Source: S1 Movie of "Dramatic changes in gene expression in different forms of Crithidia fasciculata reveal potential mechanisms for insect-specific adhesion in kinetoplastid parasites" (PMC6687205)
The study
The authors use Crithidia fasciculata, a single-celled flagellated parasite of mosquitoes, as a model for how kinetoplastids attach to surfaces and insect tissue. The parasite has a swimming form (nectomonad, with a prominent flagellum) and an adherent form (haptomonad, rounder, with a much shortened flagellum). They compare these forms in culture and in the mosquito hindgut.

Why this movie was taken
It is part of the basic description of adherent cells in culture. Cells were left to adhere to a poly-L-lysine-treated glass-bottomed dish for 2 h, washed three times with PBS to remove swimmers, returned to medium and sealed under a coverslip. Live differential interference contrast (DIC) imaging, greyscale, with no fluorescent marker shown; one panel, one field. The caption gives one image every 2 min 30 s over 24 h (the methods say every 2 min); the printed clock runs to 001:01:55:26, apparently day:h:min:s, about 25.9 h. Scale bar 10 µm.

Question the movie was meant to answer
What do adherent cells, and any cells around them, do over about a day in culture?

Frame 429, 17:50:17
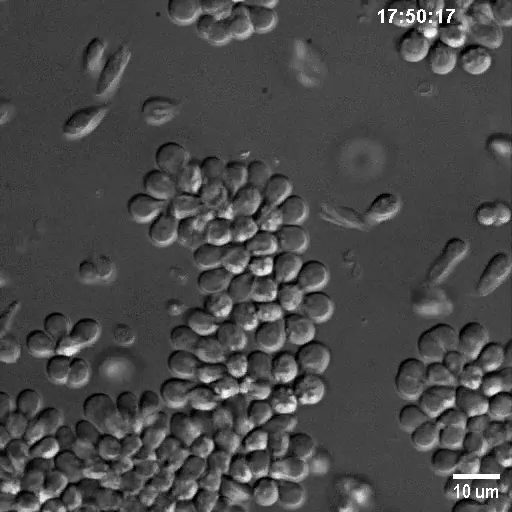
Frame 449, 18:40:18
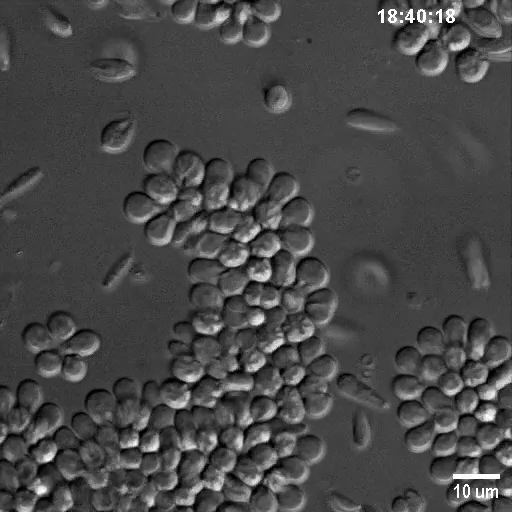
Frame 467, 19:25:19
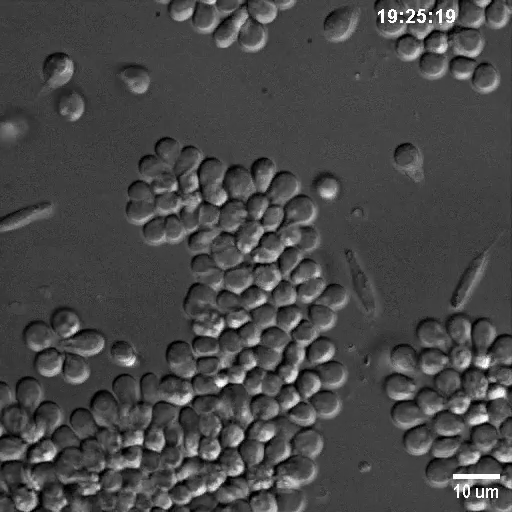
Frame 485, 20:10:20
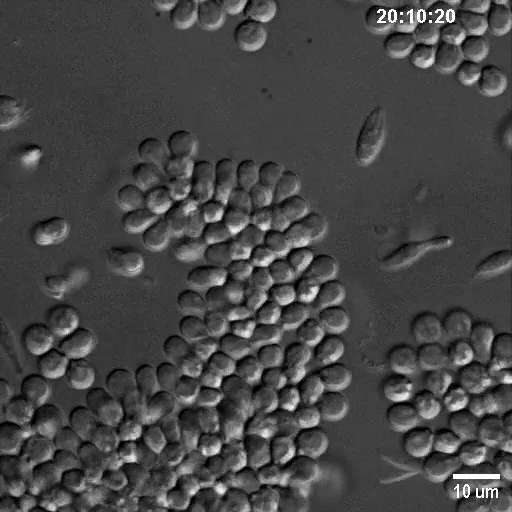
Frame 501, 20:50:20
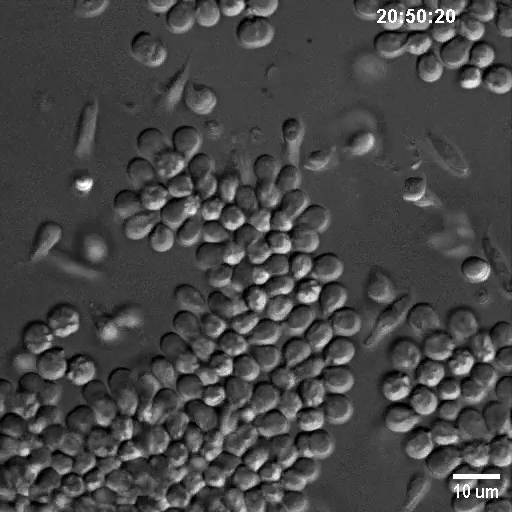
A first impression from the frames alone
Sister haptomonads leave or stay as complete pairs, as if the mother sets the fate before cytokinesis. In the frames, about eight attached cells at 22:10 become four by 22:15. By the notes' lineage, both daughters of the two lower mothers are missing and both daughters of each upper mother remain. Pairs also left together by 09:35, 15:25 and 19:05. It is known that rosette cells can divide into either two attached cells or two swimmers. Inference: if one sister simply inherited the old attachment and the other failed, losses should be one per pair, which is mostly not seen. The likely exception at 18:25, where one sister vanished and one stayed, makes the rule probabilistic. Poly-L-lysine may hold some cells that have already switched.

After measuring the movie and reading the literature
Sister parasites often leave in pairs, not always
When a surface-attached mosquito parasite divides, its two daughters usually both stay or both swim off, as the authors already reported, but in 5 of the 17 followed divisions that released a swimmer only one sister was seen to leave.

Attached Crithidia build rosettes by dividing in place, and some progeny swim away. The first reader proposed that sisters leave or stay as complete pairs, so that the mother decides before cytokinesis. The second half cannot be tested here: nothing marks flagella or attachment plaques, and no position-matched comparison of neighbours was made.

The pair losses are largely there. In the small left colony of S1, both daughters of a lower mother are gone by about 09:35, and the right-hand pair leaves at about 17:35-17:50 while two other pairs stay. Between 22:10 and 22:15 eight cells become four; the missing cells are both daughters of the two lower mothers. One identity is uncertain, although template matching favours the reader's assignment. The rim events at 15:25 and 19:05 are too crowded to assign.

The rule is not strict. At 18:25 one sister leaves and the other stays for about two hours. In S3, filmed every two minutes, six pairs leave within about ten minutes. A peripheral pair splits for at least 150 min, another leaves about 54 min apart, and two sisters leave alone before the movie ends. S2 contains a clear split. Over 26 divisions, 12 lost both daughters, 9 kept both and 5 split. Random pairing predicts about 13 splits (P=0.0018). The strength of this depends on scoring: with all doubtful calls against the rule it is 8/8/8 and P=0.089, and S1 alone falls to P=0.22-0.30 if one overlapped cell is reassigned. One S3 rosette alone shows no excess (P=0.38). The counts are by eye and ignore position and shared ancestry.

The 22:15 event cannot show maternal control. The mothers of the leavers are themselves sisters and lie beside the advancing mass; the mothers of the stayers are the other sister pair, on the far side. Mother, grandmother and position are confounded. Pairs that leave in S3 while neighbours stay argue against position alone, but this was not measured. My best account is a state shared by sisters, inherited or local, with each cell detaching on its own schedule.

The core finding is already printed. The source paper says divisions typically give two cells that stay or two that transform and detach almost simultaneously, illustrated in Fig 3B and S3. The same group's 2024 paper repeats it. What remains is the exceptions, which "typically" allows and which I did not find counted.

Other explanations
(1) Shared position or crowding. At 22:15 the two lower mothers, beside the advancing main mass, lose all daughters; the upper two lose none. Against it as sole cause: in S3 pairs leave while adjacent cells stay. Not tested quantitatively. Major contributor: about 35%.
(2) State set before the mother. The two mothers of the 22:15 leavers are themselves sisters (bottom pair of 17:15), and the two whose daughters stayed are the left pair. One event, confounded with position: about 15%.
(3) Independent departure of each daughter. Disfavoured in the best pooled count (P=0.0018) but not excluded under worst-case scoring (P=0.089) or in the S3 top-left rosette alone (P=0.38): about 20%.
(4) One sister keeps the old attachment. Not the rule (12 of 17 releasing divisions lost both); could explain the 5 splits.
(5) Lineage swap in S1 between l2 and m1: about 20%; cannot explain S3.
These overlap and need not sum to 100%.

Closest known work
PMC6687205 (source; opened): states the pairwise rule itself. Left over: frequencies and the split or staggered sisters.
PMC11520290 (same group, 2024; passages opened): repeats that rosette cells produce "either two attached cells or two swimming cells". It also says one of a pair of newly attaching swimmers typically detaches, a different situation.
PMC10195081 (Leishmania haptomonads; passages opened): dividing cells with both flagella attached, read as both daughters staying; raises asymmetric division as a possibility and cites Skalicky 2017 (not opened).
PMC5957336 and PMC5039179 (search listings only, not opened): T. congolense flagellar shortening and asymmetric division, T. vivax asymmetric division; other settings.

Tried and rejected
The both-or-neither rule was rejected by splits in S1, S2 and S3. The two rim events were dropped as pair evidence (crowding, 5-min gaps). Departures in the S3 top-right rosette (frames 71 and 79) and bottom rosette (5 and 55) were left out because sisterhood was not seen; if those are sisters, their gaps of about 16 and 100 min would count against synchronous departure. Random-pairing tests are exploratory: one scorer, not blind, both-stay pairs counted in only one S3 rosette, no position control, generations not independent, S2 only one division counted. Among leaving events in the S3 middle and top-right rosettes, where both-stay pairs were not counted, the test has no power. One template script crashed and was rerun.

